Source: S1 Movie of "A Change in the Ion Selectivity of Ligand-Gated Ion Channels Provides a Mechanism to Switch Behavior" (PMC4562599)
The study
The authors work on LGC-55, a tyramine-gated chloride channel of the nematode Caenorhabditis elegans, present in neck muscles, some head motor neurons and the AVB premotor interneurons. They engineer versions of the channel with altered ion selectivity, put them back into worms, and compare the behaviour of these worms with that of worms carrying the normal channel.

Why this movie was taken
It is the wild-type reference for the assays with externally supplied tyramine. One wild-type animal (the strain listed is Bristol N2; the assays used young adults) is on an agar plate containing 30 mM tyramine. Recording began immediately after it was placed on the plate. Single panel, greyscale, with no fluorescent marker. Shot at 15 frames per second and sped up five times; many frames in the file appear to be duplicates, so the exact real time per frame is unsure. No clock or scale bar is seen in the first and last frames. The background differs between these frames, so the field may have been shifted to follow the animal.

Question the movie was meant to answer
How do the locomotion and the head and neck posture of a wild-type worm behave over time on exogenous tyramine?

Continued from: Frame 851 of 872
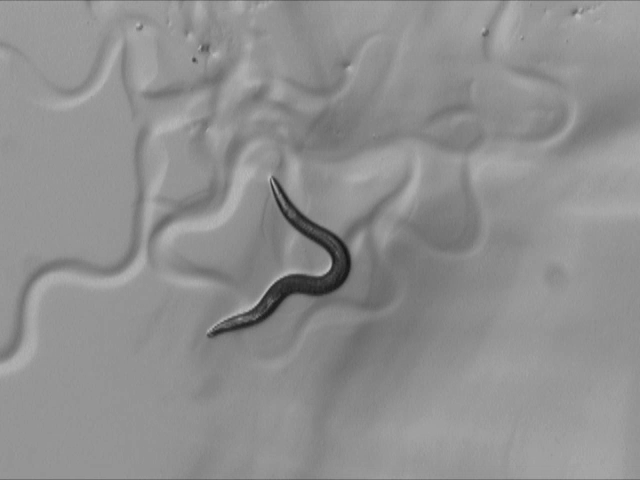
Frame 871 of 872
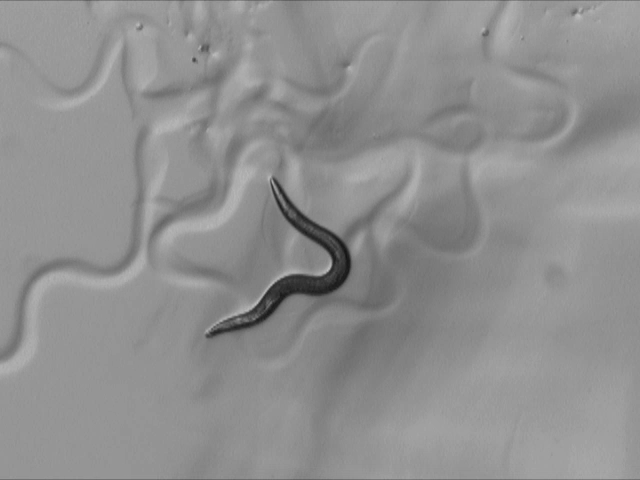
The worm stays immobilised to the end of the recording. Its body-wall muscles start no new bend and pass no wave, the mid-body bend is unchanged, and neither the head nor the tail swings. Neither tip moves by more than about 1% of a body length, too little to count as renewed crawling.

This stretch is short and adds only modestly to the evidence, but it extends the stillness seen at frame 851 without any recovery, so sustained tyramine action still fits better than an ordinary pause. Chloride entry through LGC-55 is probably holding neck muscle and AVB hyperpolarised, while SER-2 may be contributing to the loss of body movement, as in earlier work. Stillness alone cannot separate these routes, or show whether the remaining bend is held by muscle tone or by the agar surface.

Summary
*C. elegans* crawls by passing alternating dorsal and ventral contractions along its body wall. AVB favours forward waves and AVA backward ones, while separate head motor neurons bend the neck. Tyramine opens LGC-55, and the entering chloride should quiet neck muscle and AVB; SER-2 may also reduce body movement. Times are frame numbers, since the real time per frame is uncertain.

From frame 1 to about frame 50 the worm crawled forward, swinging its head widely to both sides. By frame 61 it had folded its front end against its body; it backed off briefly, refolded, and from about frame 118 reversed out of the fold. The tail then led without a switch of direction or omega turn for roughly eight to ten body lengths, with waves running from tail to head. Backward travel was fastest around frames 157–213 and then fairly steady to about frame 550, where it fell abruptly. It became intermittent, dropped to a quarter of a body length over frames 631–741, and had practically ceased by about frame 720. The worm stayed still through frame 871.

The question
The movie answers this for one animal. Locomotion goes from forward crawling, through a fold, to one very long reversal, then to slowing and immobility. The head bends strongly to both sides at first and folds against the body by frames 61–117. From about frame 131, once unhooked, it is drawn along the path of the body without swings of its own, and at frames 613–671 it slowly straightens as travel fades. Head swinging therefore stops long before the body does. The same order was reported earlier for wild-type worms on 30 mM tyramine, where the head lost movement in about half the time the body did, and head movement persisted in *lgc-55* mutants [PMC3614513]. The final neck is nearly straight and total body length stays within a few percent, so there is no obvious neck contraction, but relaxation or lengthening of the neck is not resolved. Without a drug-free or mutant control, this movie alone cannot attribute the changes to tyramine or LGC-55.

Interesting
First, the reversal is extraordinarily long. A touched wild-type worm in the same paper reverses for only about one and a half body lengths before an omega turn. Constant tyramine could hold AVB down without the timing of natural RIM release, and so prevent the usual switch. The direction is certain; the cause is a guess. Calcium imaging of AVA and AVB during exposure, in wild type and *lgc-55* mutants, would test it.

Second, travel failed before bending did: around frames 555–600 and 670–710 muscles near the tail still deepened bends while propagation stalled. Drive or coordination may fail before contraction. I am moderately sure of the sequence in this worm, but not of its cause. Curvature tracking with muscle calcium imaging in wild type, *lgc-55* and *ser-2* mutants could separate these.

Third, the immobile worm keeps a deep mid-body bend. This could be residual muscle tone or a slack body held by its groove and surface tension. The posture is clear; its cause is not. Prodding the worm or moving it into liquid would help.

